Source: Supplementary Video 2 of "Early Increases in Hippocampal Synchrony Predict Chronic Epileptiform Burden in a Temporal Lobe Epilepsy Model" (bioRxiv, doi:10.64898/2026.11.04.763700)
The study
The authors use pilocarpine to induce status epilepticus in mice, a model of temporal lobe epilepsy, and follow the same animals for 16 weeks with two-photon calcium imaging of hippocampal CA1 and with separate EEG recordings.

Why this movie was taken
It is an example recording for examining single population events in CA1, 10 weeks after pilocarpine. The Thy1-jRGECO1a mouse is awake, head-fixed on a treadmill and imaged through a hippocampal window. jRGECO1a is a red calcium indicator, mainly in excitatory neurons, shown in grey (brighter when calcium rises). Panel A: raw video, one plane, 30 frames per second, field about 600 × 600 µm, scale bar 100 µm, clock in seconds (0.00 to 66.40 s), with a counter of PSAs (periods of synchronized activity: estimated spikes within five frames reach at least 25% of the number of neurons). Panel B: polar plot for propagation speed (rings, mm/s) and direction, with anterior, posterior, medial and lateral marked. Panel C: still image of the field; the colour key gives the frame relative to PSA onset in which a cell first fired (−1 cyan, 0 orange, +1 yellow).

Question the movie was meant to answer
When many CA1 cells fire together, is there any spatial or temporal order to their activity, and how does it compare from event to event?

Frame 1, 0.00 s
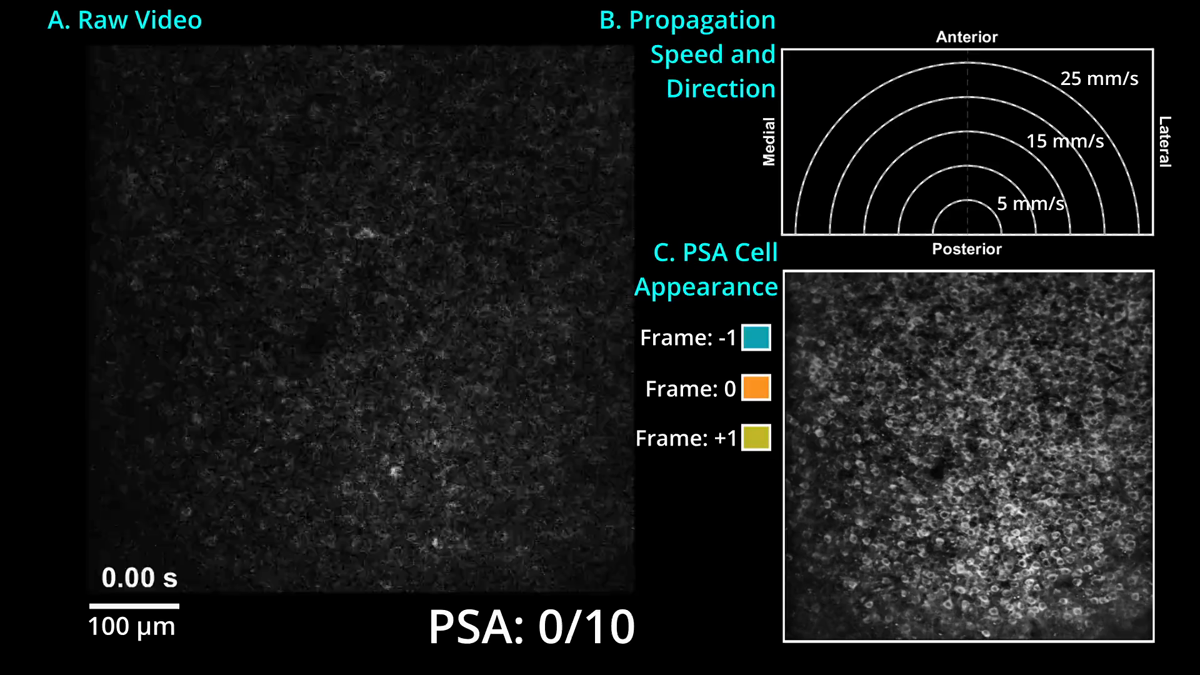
The excitatory neurons of CA1, mostly pyramidal cells, are packed here into a thin sheet of cell bodies, which the reference still shows as hundreds of rings because jRGECO1a fills the cytoplasm and is largely excluded from the nucleus. From other work, these cells are driven mainly by CA3 Schaffer collaterals and by entorhinal input, have few excitatory connections with one another, and are restrained by basket and other interneurons, so in a healthy awake animal only a small fraction fires at once. Spikes open voltage-gated calcium channels, and the indicator brightens within tens of milliseconds and fades over hundreds, so it tracks firing with a lag.

Pilocarpine status epilepticus typically kills some interneurons and rewires excitatory circuits. Ten weeks on, the recording asks whether cells that fire together do so simultaneously, as a travelling wave or in a repeated order. At 30 frames per second, a wave at 15 mm/s would cross this field in just over one frame.

For now the network is between population events: most somata sit near baseline calcium, only a few isolated cells are bright, and the counter reads 0 of 10. Those few cells are probably firing or still clearing calcium from recent spikes; a single frame cannot say which.

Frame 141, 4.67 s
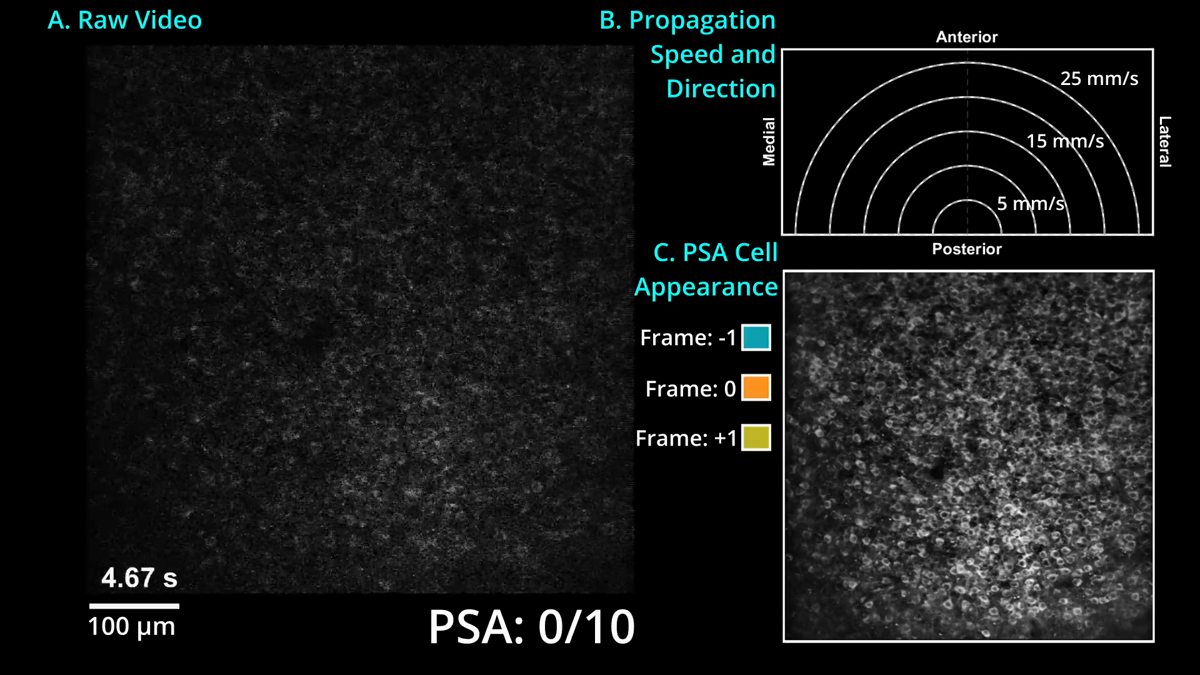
The CA1 network stays in its sparse, unsynchronized state for these 4.67 s, and the counter remains at 0. The few cells that were bright at the start brighten slightly further until about 0.27 s, lose roughly half their signal by 0.8 s and merge into the baseline by about 1.6 s. This helps with the question left open earlier. In other work jRGECO1a in Thy1 mice halves in 110–180 ms once firing stops (visual cortex, PMC6181368), so a decline this slow suggests that these cells kept firing at a falling rate for much of a second, not only that they were clearing calcium.

Around 2.67 s the two brightest of them, about 260 µm apart, rise again together with a third cell in the posterior half, which hints at a shared input. One or two others brighten weakly near 3.07 s, and a posterior cell does so from 4.40 s. Their neighbours do not visibly follow, which fits remaining inhibition keeping the rest below threshold, though single spikes could be lost in the noise. So even 10 weeks after pilocarpine this population is not continuously overactive; synchrony, when it comes, must arise from this quiet background.

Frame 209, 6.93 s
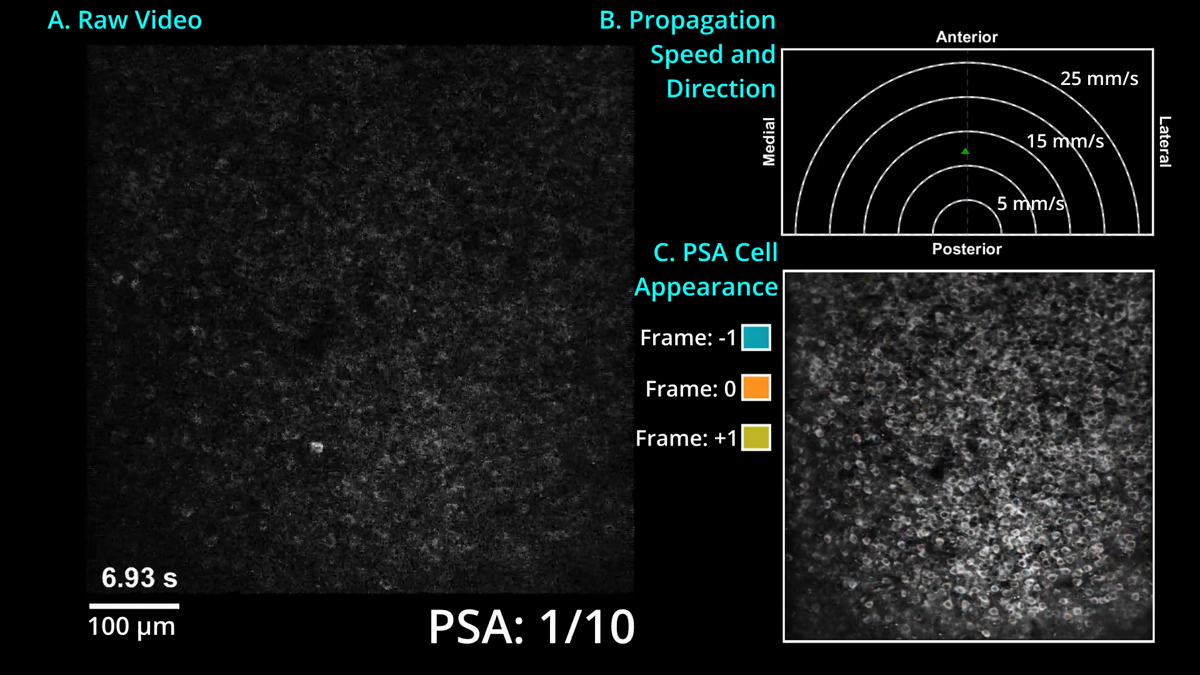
CA1 abruptly leaves its sparse state and produces its first population event: jRGECO1a is already bright across the cell layer at 4.80 s, as the counter reaches 1, having been at baseline at 4.67 s. The signal then roughly halves about every 0.13–0.2 s and is near baseline by 6.13 s, close to the indicator's own decay, so the firing itself was a brief discharge rather than sustained seizure firing. Feedback inhibition and calcium-activated potassium currents probably ended it.

Recruitment is ordered. Between 4.80 and 4.93 s posterior somata have already lost about half of their calcium signal while the most anterior ones are still gaining. The map, replayed slowly, places first firing within three frames, about 100 ms: scattered early cells, many central or posterior, then a dense posterior and central majority, then a late group confined mainly to the anterior third. The fitted direction is anterior, at roughly 12 mm/s, although line-by-line scanning could mimic such a lag if uncorrected. With few direct CA1 connections, a shared volley from CA3 or entorhinal cortex is a likely driver. In epileptic rats of a related model the direct entorhinal input is strengthened while CA3 input is unchanged or weaker (PMC11276980).

By 6.93 s only a few cells are bright, so isolated firing has resumed.

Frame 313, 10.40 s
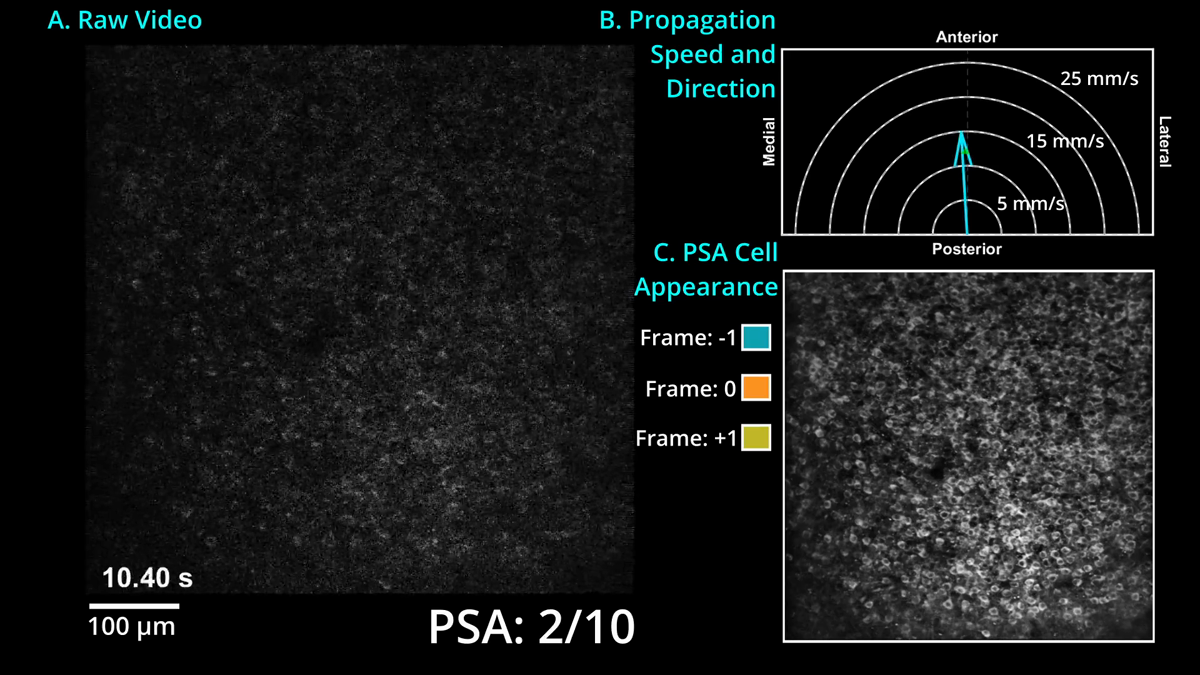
CA1 falls almost silent and is then caught at the onset of a second population event. The few pyramidal cells firing alone, mostly in the posterior half, are brightest from about 7.1 to 7.6 s and have nearly faded by 8.67 s. From then on only one or two cells brighten alone, the clearest a posterior one at 9.73 s that is fading by 10.00 s, so no slow build-up of somatic calcium across the layer precedes this event. That favours an abrupt trigger, probably a synchronous volley from CA3 or entorhinal cortex, though subthreshold changes would be invisible here.

At 10.40 s the counter reaches 2, about 5.6 s after the first event began, yet most somata still look dim, probably because jRGECO1a has barely begun to respond. The evidence for synchrony at this instant is therefore the authors' spike estimate.

Their fit again points anterior, slightly medial, at about 15 mm/s. Crossing times of roughly 40 ms now and 50 ms before differ by less than one frame, so the shared direction means more than the speed difference. It hints at a repeated route.

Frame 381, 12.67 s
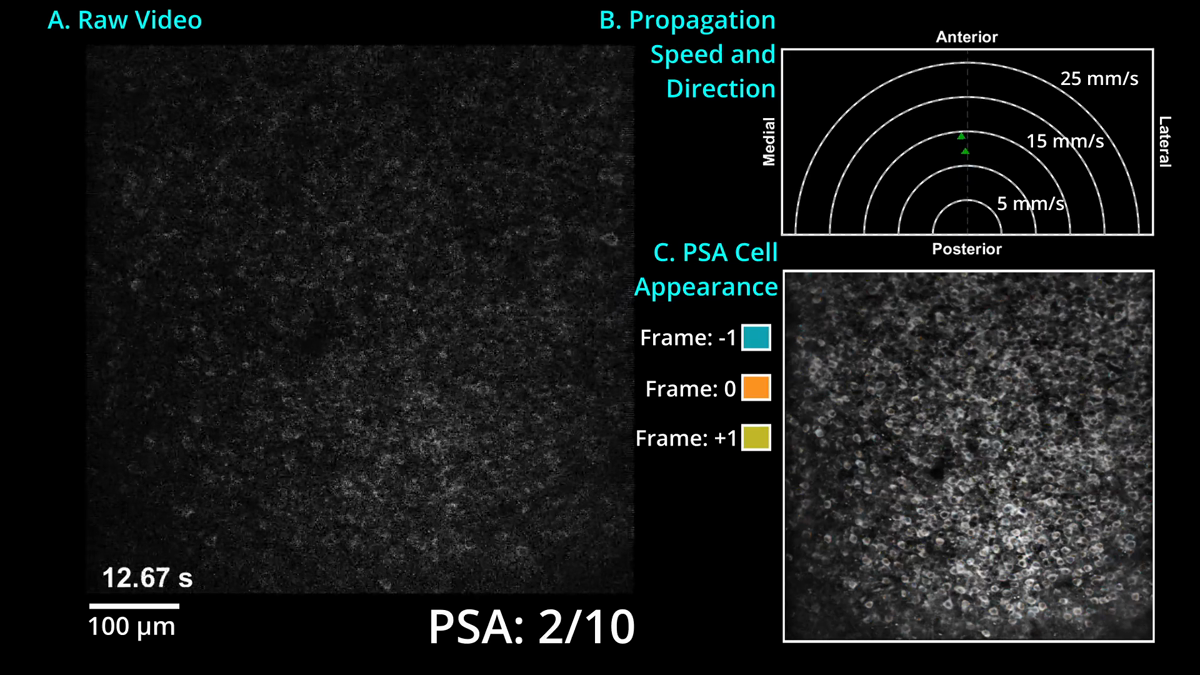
The CA1 network completes its second population event and returns to its sparse state. Calcium is high in somata throughout the field by 10.53 s, confirming that 10.40 s caught the very start. The signal then halves about every 0.13 s, to a quarter by 10.80 s, and is near baseline by 11.87 s. That is about as fast as jRGECO1a itself decays in Thy1 mice in other work (PMC6181368), so most firing must have stopped within a fraction of a second; recruited inhibition and potassium currents probably stopped it.

The replayed map again shows order with much overlap. The earliest cells are scattered even into the anterior field, the next group is densest posteriorly, and the last fills the anterior and central field. Late cells now reach farther back than in the first event, although the division between groups also depends on when the event falls within a scan. The scattered early cells suggest that unusually excitable or strongly driven neurons fire ahead of a broad gradient, rather than a sharp front passing from neighbour to neighbour. That fits a distributed shared volley, but does not prove it.

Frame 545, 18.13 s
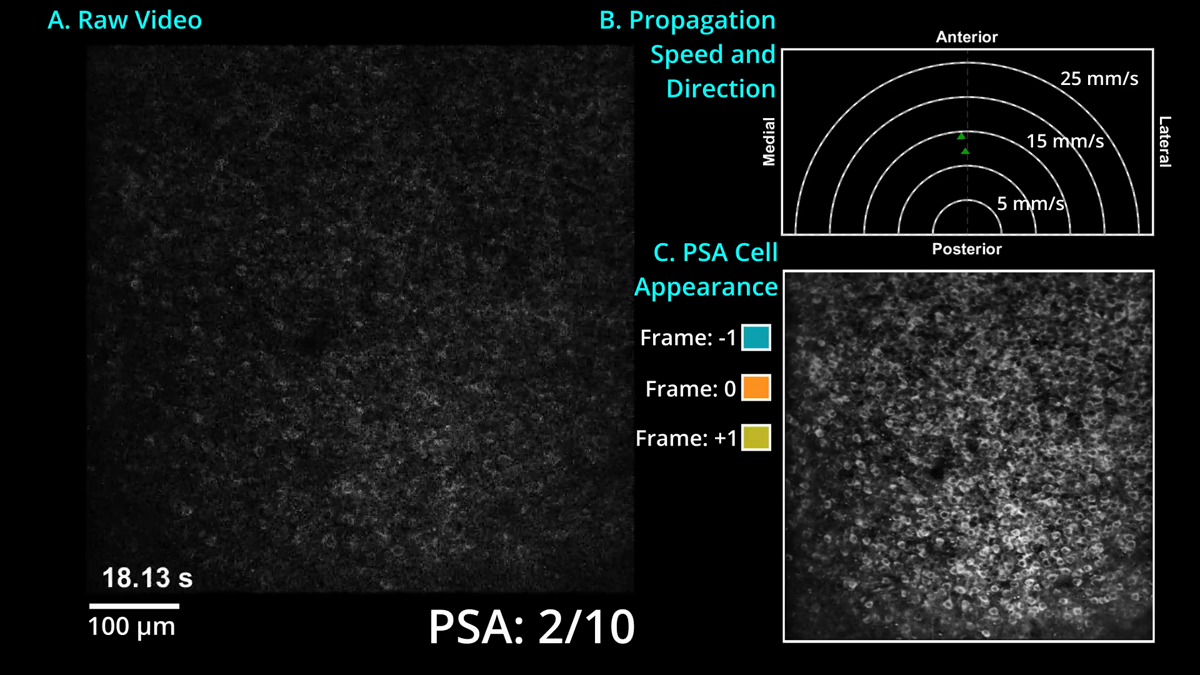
The CA1 network stays unsynchronized throughout, and the counter remains at 2. By 18.13 s, 7.7 s have passed since the second event began, longer than the 5.6 s between the first two, so two intervals already argue against a fixed rhythm. In other work the slow afterhyperpolarization of CA1 pyramidal cells lasts about 3–5 s after ten spikes and longer after more (PMC8730529), so it could contribute to the pause if cells fired strongly. The network may equally be waiting for a chance trigger upstream or for slower synaptic recovery, which cannot be seen here.

From 16.0 to about 17.5 s at least six scattered somata, spread over nearly 300 µm, hold raised calcium together: a posterior pair about 70 µm apart, lateral cells and anterior cells. They include the two brightest cells of the opening seconds and the third that joined them near 2.67 s. The same cells returning together makes chance overlap unlikely and points to a shared input, or to a small assembly or cell type that responds alike. Their neighbours do not follow, so this co-activity is not enough to ignite the layer, which fits weak local excitation and working inhibition.

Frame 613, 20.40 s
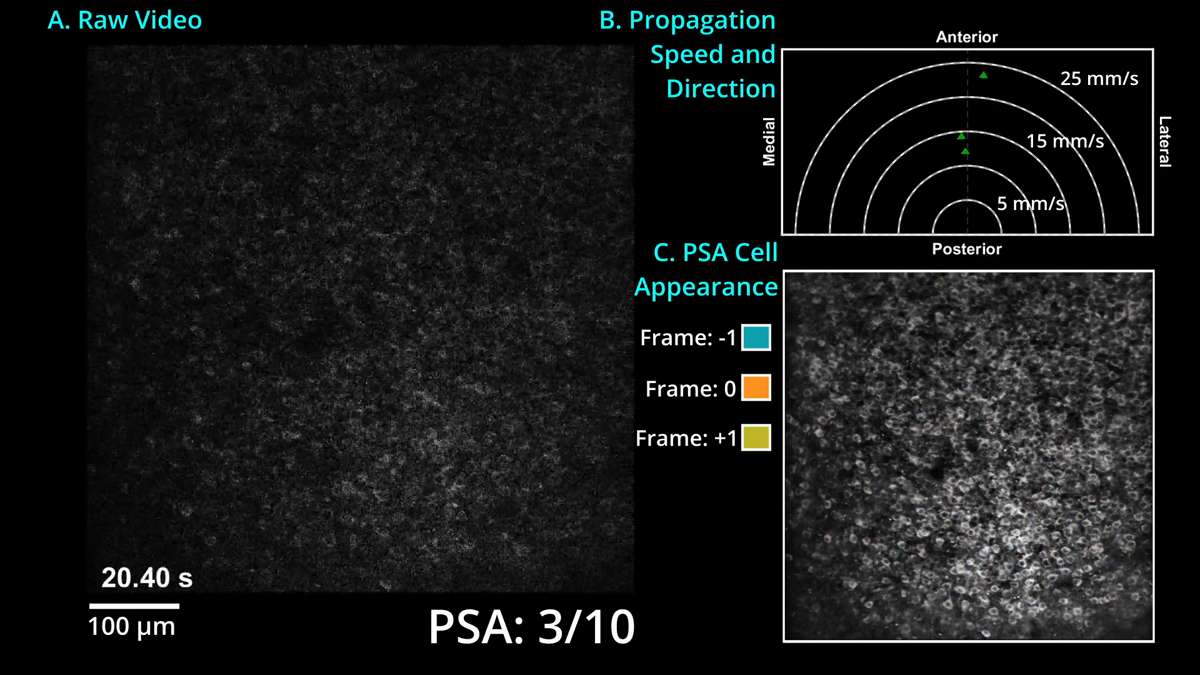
The CA1 network fires its third population event, again from a quiet layer, and is caught mid-rise. At 18.27 s somata in the posterior half are already bright while the most anterior ones are still at baseline, and by 18.40 s the whole field is calcium-loaded. The signal has largely gone by 18.93 s and is close to baseline by 19.60 s, so this was another brief, self-ending discharge, about 8 s after the second event.

The posterior lead is therefore visible in the calcium signal itself. It matches the replayed map: early cells are scattered but densest posteriorly, the majority fill the posterior and central field, and late cells cluster in the anterior third. The fit again points anterior, now slightly lateral, at roughly 23 mm/s. That would cross the field in about 26 ms, less than one frame. A real sweep would produce this picture, but so would a simultaneous volley arriving partway through a scan whose lines run from anterior to posterior, because posterior cells would be imaged last and so show it first.

Direction is repeating better than speed, but until scan timing is known this does not establish an anatomical gradient. Individual early cells still lie among late neighbours.

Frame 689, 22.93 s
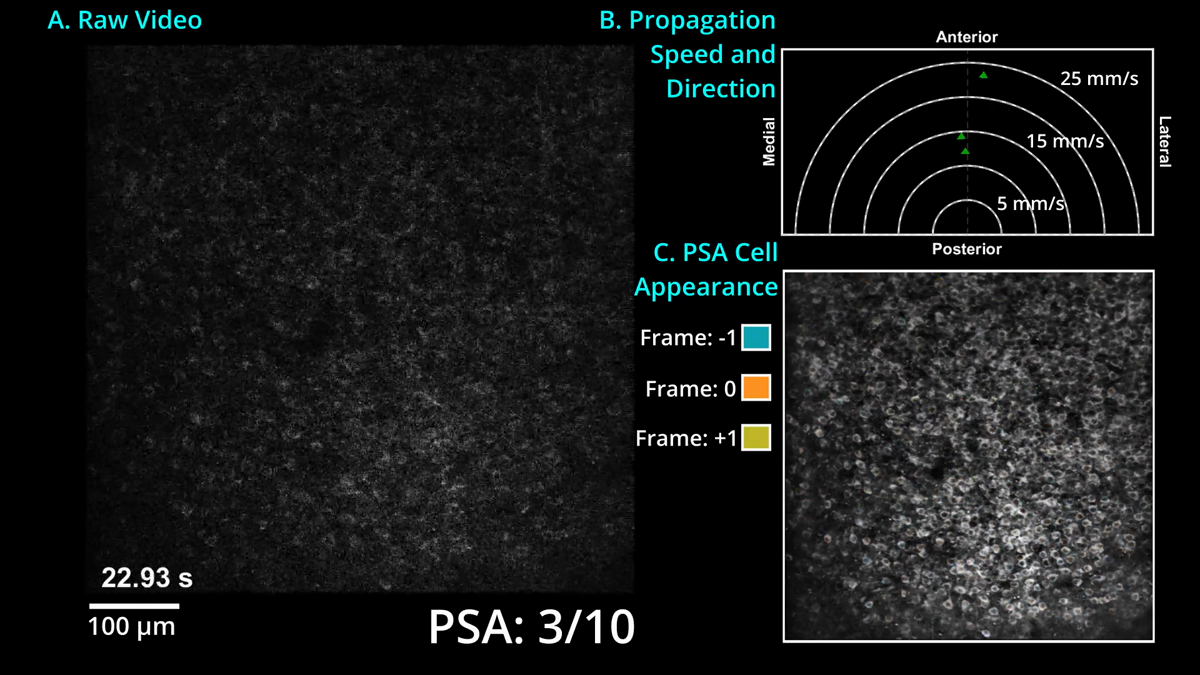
The CA1 network stays in its sparse state after the third population event, with the counter still at 3. One posterior soma brightens sharply at 20.53 s and has largely dimmed by 21.20 s. A different cell, roughly 50 µm away and slightly more anterior, is modestly brighter at 21.60 s and has faded by 22.13 s. From then on no soma stands out clearly.

The first of these is the same cell that fired alone at 6.93 s, about 2.2 s after the first event; now it fires about 2.3 s after the third event's onset. At least some pyramidal cells are therefore excitable again well before the next discharge, which weakens the idea that postspike potassium currents in CA1 alone set the long gaps. Most cells stay silent, though, so their recovery is untested.

The delay of about 1 s between these two cells is far too long for the population sweep or for direct synaptic relay. They were probably driven independently, and again their neighbours did not follow.

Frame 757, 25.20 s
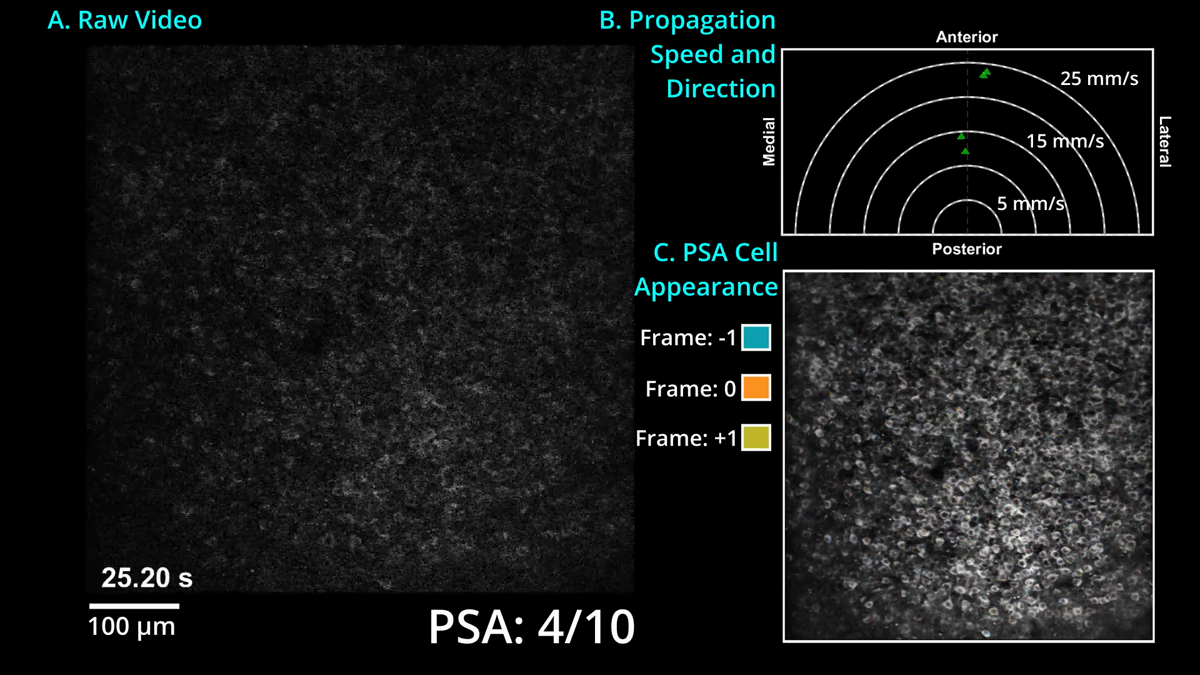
The CA1 network fires its fourth population event, again without visible build-up and again caught mid-rise. At 23.07 s posterior somata are bright while the most anterior ones are still at baseline, and by 23.20 s calcium is high across the field. Cells lose most of that signal by 23.73 s, and no soma stands out by 25.20 s. The gap since the third event is just under 5 s, so most pyramidal cells can join again within that time. This answers the recovery question left open earlier and argues against CA1 exhaustion as the cause of the 8 s gap.

Recruitment closely repeats the third event, with scattered early cells, a posterior and central majority and a late anterior group. The fit is again anterior, slightly lateral, at about 24 mm/s.

The close repeat fits a shared route of activation. It would also arise if two near-simultaneous volleys reached CA1 at about the same point of the scan: uncorrected line timing, running from anterior to posterior, would give a nominal 18 mm/s toward anterior.

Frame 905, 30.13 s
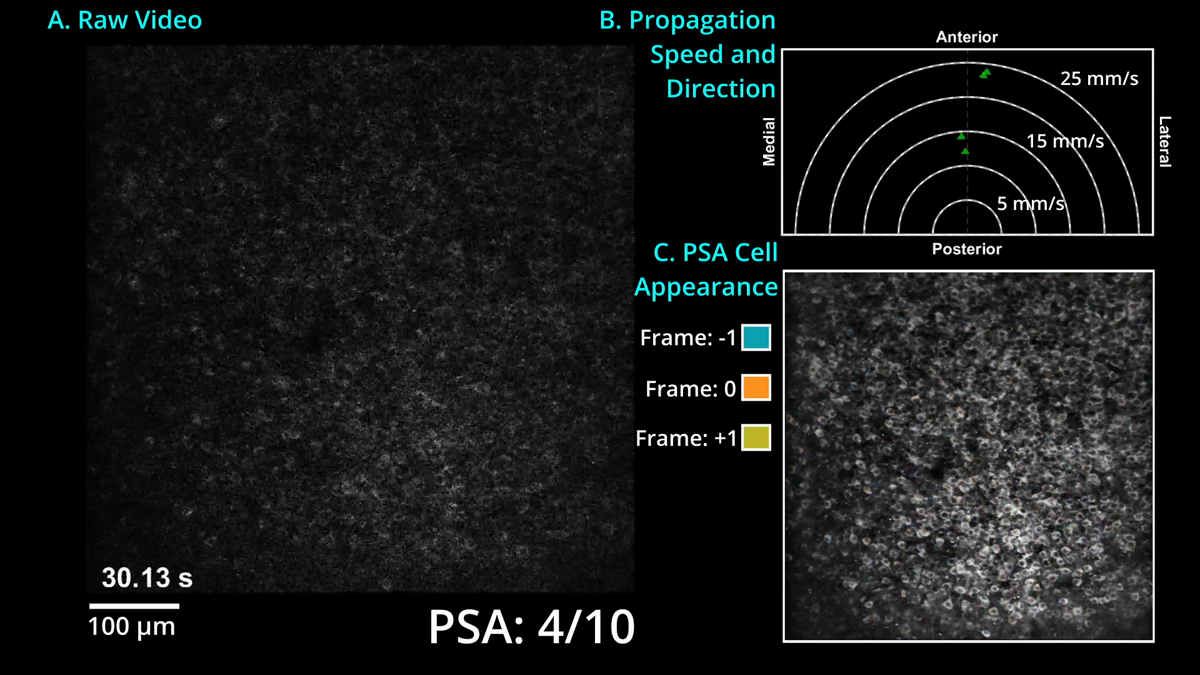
The CA1 network stays in its sparse state for almost 5 s, and the counter remains at 4. Nearly 7 s have passed since the fourth event began, so the roughly 5 s gap before that event did not mark a faster rhythm.

The clear activity comes in two small bouts, at about 26.8–27.3 s and 28.9–29.6 s. Both involve largely the same cells that were co-active at 16–17.5 s: one or both of the posterior pair, lateral cells, and two neighbouring cells in the anterior half. They are hundreds of micrometres apart, hold calcium for half a second or more, and are back near baseline by 30.13 s without the layer igniting. Repetition in the same set argues against chance overlap. These cells may share an input, form a small assembly, or follow a behaviour such as running, which is not shown; some could even be interneurons, since the promoter is only mainly excitatory. Calcium held this long is less like a single sharp wave, which lasts only about 100 ms in other work. Population events may need stronger or tighter input, or a momentary lapse of inhibition; the recording cannot separate these.

